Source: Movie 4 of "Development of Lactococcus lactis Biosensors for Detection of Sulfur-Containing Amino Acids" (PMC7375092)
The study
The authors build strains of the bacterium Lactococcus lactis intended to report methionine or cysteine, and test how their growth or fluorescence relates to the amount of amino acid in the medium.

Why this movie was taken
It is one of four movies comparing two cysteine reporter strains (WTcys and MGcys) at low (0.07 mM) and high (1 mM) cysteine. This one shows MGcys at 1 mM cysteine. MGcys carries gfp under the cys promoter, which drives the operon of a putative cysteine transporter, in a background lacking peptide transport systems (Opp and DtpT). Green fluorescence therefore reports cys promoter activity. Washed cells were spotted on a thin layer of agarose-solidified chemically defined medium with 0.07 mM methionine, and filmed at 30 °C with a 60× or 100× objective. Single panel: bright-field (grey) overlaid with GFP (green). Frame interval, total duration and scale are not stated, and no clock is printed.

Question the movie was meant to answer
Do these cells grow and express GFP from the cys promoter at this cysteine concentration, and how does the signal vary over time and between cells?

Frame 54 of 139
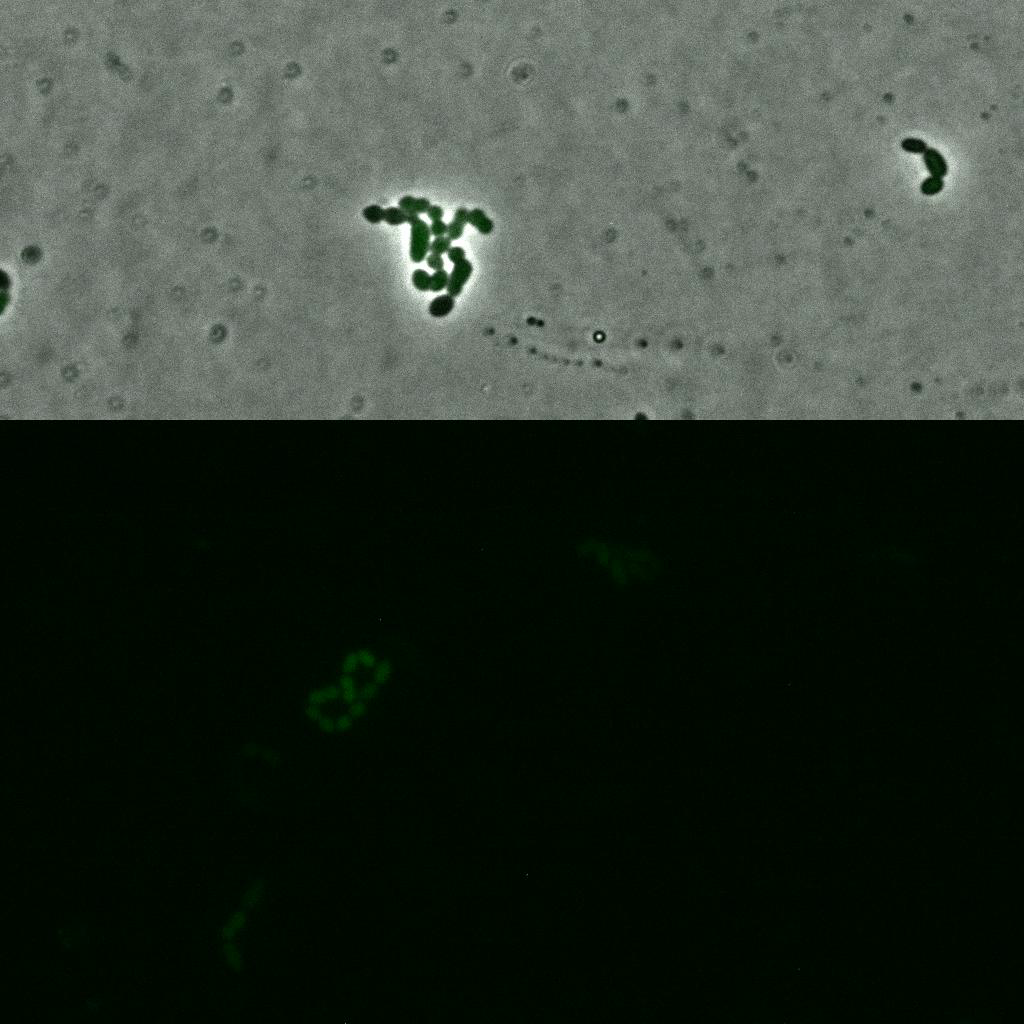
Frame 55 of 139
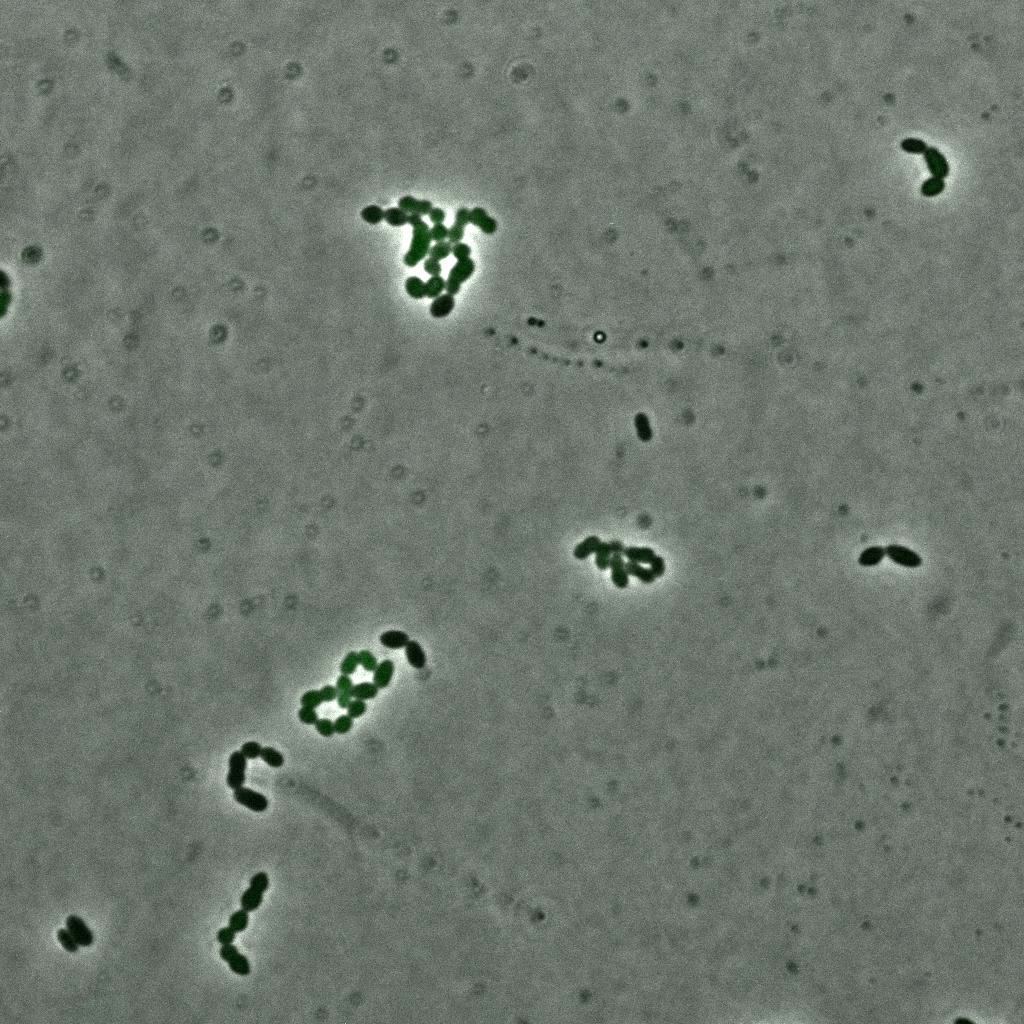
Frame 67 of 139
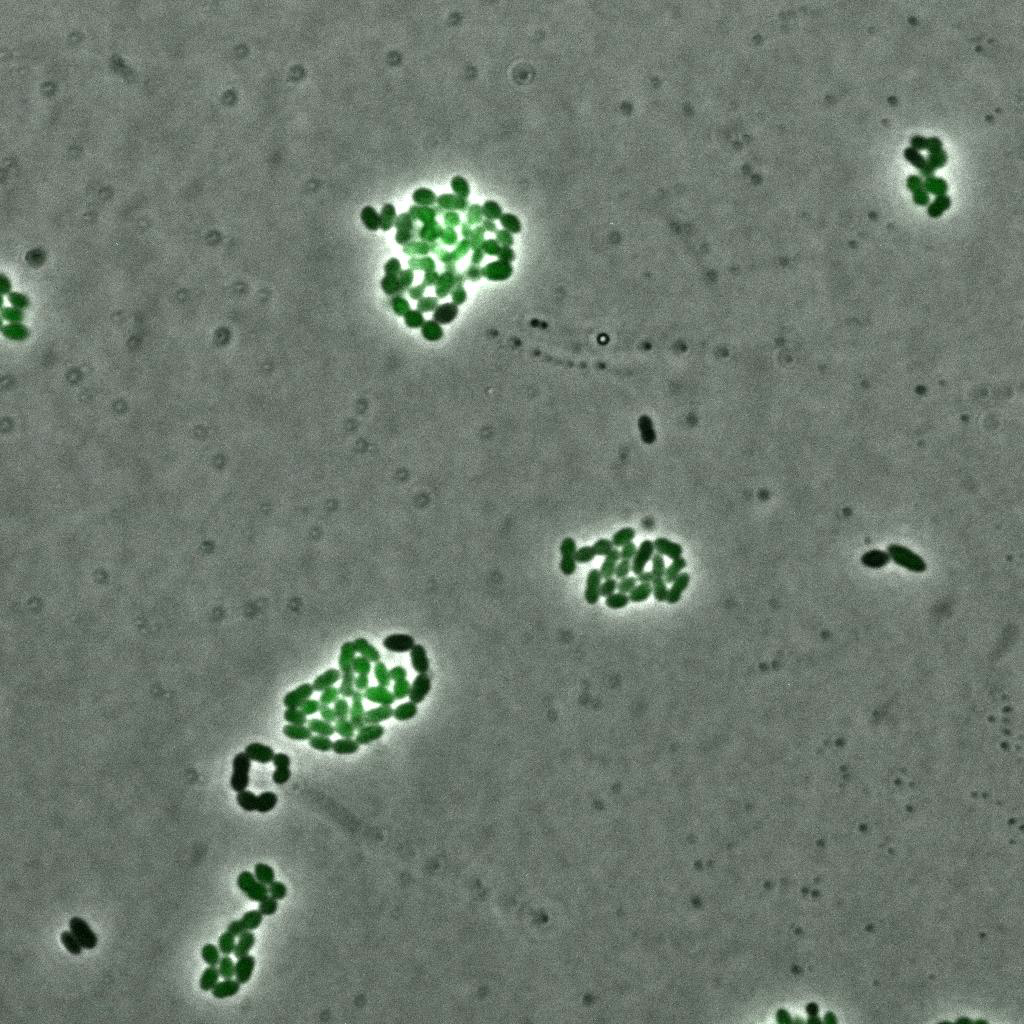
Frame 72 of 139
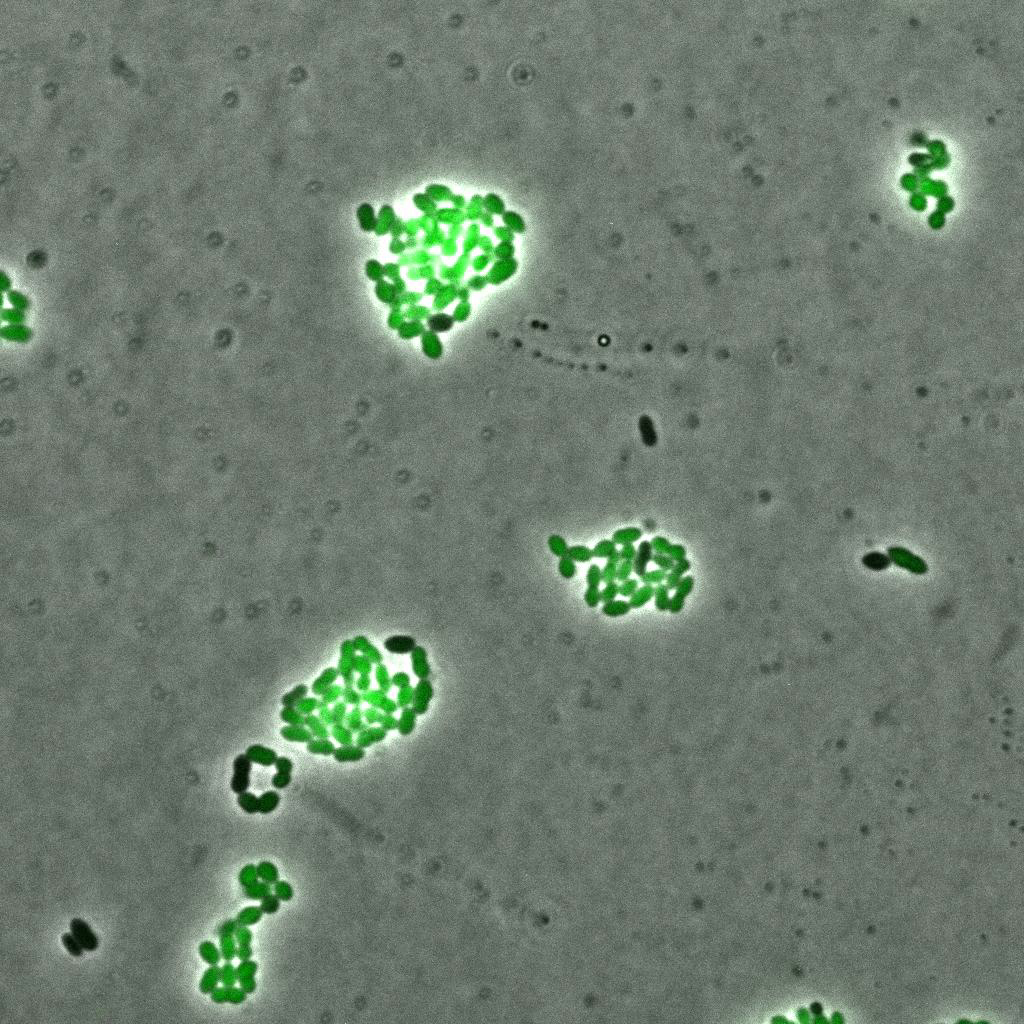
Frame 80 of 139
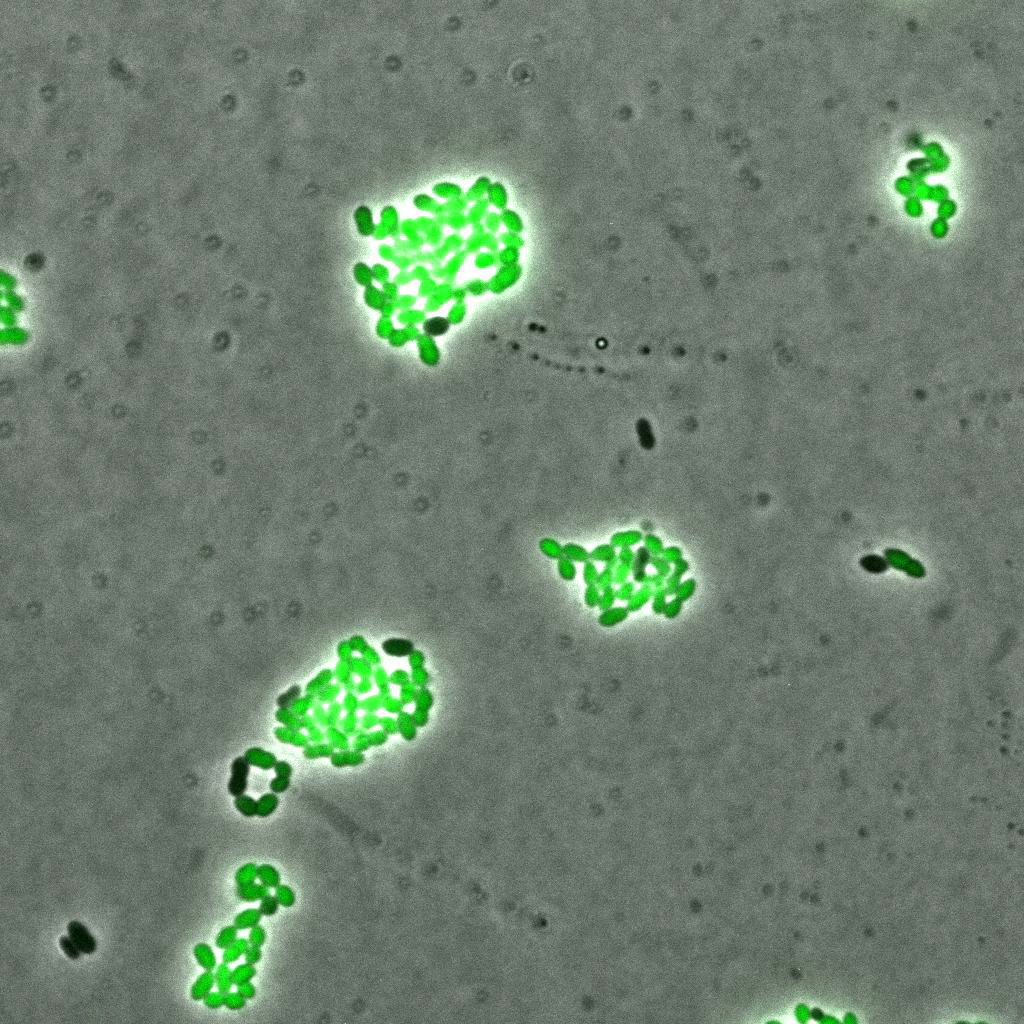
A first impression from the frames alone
GFP rises together in separate colonies as growth slows, including in a cell that barely lengthens. The frames show modest GFP while colonies expand fastest (51-64). GFP then rises steeply over about frames 68-80 as area growth slows, and peaks near 86-88. One sister of the isolated pair brightens without crowding and with little lengthening, so neither reduced dilution nor local density is enough to explain the rise. Established: L. lactis CmbR-regulated sulfur genes are generally activated when cysteine is scarce, and GFP needs oxygen to mature. Inference: a shared cue (growth arrest, falling internal cysteine, cysteine oxidation, or more oxygen for maturation as metabolism slows) acts on every active cell. The promoter may respond to entry into arrest as well as to cysteine, which would matter for its use as a biosensor.

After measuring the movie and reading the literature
Cysteine reporter rises together in separate bacterial lineages
In 7 of 10 tracked groups of bacteria, including a cell that hardly grew, the green cysteine reporter began a steep rise within about two frames as the population's growth slowed, a burst the paper already plots for bulk cultures in its supplement.

What cannot be settled comes first: no constitutive-GFP time-lapse, translation block or nutrient addition exists for this chamber, so the cause below is inferred.

The observation holds. Lactococcus cells carrying GFP behind the cysteine-transporter promoter brighten slowly, then steeply. I measured GFP as green excess inside cells found from bright field. Of ten tracked objects, seven change slope between frames 64.6 and 66.6 and peak at 86-88: five dividing lineages, the hooked ring and the bright sister of the isolated pair. Three stay dark or nearly so, and focus is steady, so a gain or focus change is very unlikely. The field had 75% of its final cell area at frame 66. Individually, growth slowed across the onset in five of seven; the arc trace was noisy and the sister's slow growth did not change. Arc and raft were already brightening from about frame 40, so frame 66 is an acceleration.

Slower dilution cannot explain it. Production per cell area rises 4-8 fold in dividing lineages and 10-18 fold in the sister and ring. The sister's area grows 16% over frames 66-87 while its GFP goes from 10 to 55. Clipping makes the arc and raft values underestimates.

In Movie 3, the same strain at low cysteine, 9 of 15 objects turn green at frames 61-64 and six stay dark. The two WTcys movies show only a weak hump.

The paper already contains the bulk version. In Supplementary Figure 6 MGcys fluorescence stays flat through most of growth, rises at half to two-thirds of final density, peaks and declines. The dose-response uses the height of that peak. MGcys in standard medium stops growing with no such peak, so arrest alone is not enough. A constitutive reporter in the same background brightens during growth, which argues against, without excluding, oxygen or maturation. It also peaks and declines, so the later fall is not specific to this promoter.

My best explanation, at about 50%, is that scarce methionine (0.07 mM) runs low and activates sulfur control in the responsive lineages. The authors report that high methionine prevents activation and low methionine limits growth. Against it, standard medium differs in cysteine too, and the larger peak at higher cysteine is unexplained.

What remains new is lineage timing: seven of ten objects, with growth peaks spread over 12 frames, accelerate within two frames. This suggests a shared medium signal, but it refines a plotted result.

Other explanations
1. Lower dilution at constant synthesis (about 3% as main cause). For: growth slows in 5 of 7 lineages. Against: predicts 10-73 at frame 87, observed 55-171, in 7 of 7.
2. Delayed GFP maturation when oxygen returns (about 15%). For: sealed chamber, near-synchronous rise, weak humps in WTcys. Against: in the same peptide-transport background PfbaA-gfp rises during growth, and MGcys in CDM has no peak on arrest, but those are bulk plate cultures, not this chamber. In stationary L. cremoris a chloramphenicol control showed new synthesis, a different set-up.
3. General response of any promoter to growth slowdown (about 10%). For: PfbaA-gfp peaks near the end of growth. Against: no peak for MGcys in CDM; WTcys stays low.
4. Cysteine depletion or oxidation (about 15%). For: shared cue; CmbR genes respond to low cysteine. Against: larger response at 1 mM than 0.1 mM. Overlaps with methionine loss, since methionine feeds cysteine synthesis.
5. Exposure, gain or focus change (about 2%). Against: 3 of 10 objects stay dark or nearly so, rise is smooth, focus flat, Movie 3 alike.
Percentages are judgement.

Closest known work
Nearest: PMC7375092 (source, opened): same strain and media, bulk burst near the end of growth. Left as new: only the lineage-level timing, 7 of 10 objects within 2 frames, including two that hardly grew.
PMC7058034 (passages opened): same lab and microscopy, met-transporter-gfp against methionine; GFP+ and GFP- cells proliferate without changing level; different promoter, no end-of-growth burst in the passages read.
PMC8719527 (passages opened): stationary L. cremoris MG1363 still makes GFP, chloramphenicol control; different promoter and stress.
PMC9088255 (word search only): MG1363 time-resolved transcriptome; no match to cysteine, methionine or CmbR.
PMC5131005 (listing only): CmbR regulon and cysteine in S. pneumoniae.
PMC3547956 (not opened): MG1363 expression time series in milk. PMC5650638 (not opened): stationary-phase promoters.

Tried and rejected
Global drift correction under-followed the field and gave zero for Movie 3; lineage tracking was used. First split merged raft and ring; redone. Movie 5 rejected as a constitutive control (display rescaling). Earlier threshold onset in large Movie 3 colonies may come from the clipped floor, so not claimed. A dilution-only account was calculated and failed. Corrected on re-check: Movie 3 counts are 9 green and 6 dark, not 10 and 5; growth slows individually in 5 of 7 lineages, not all.

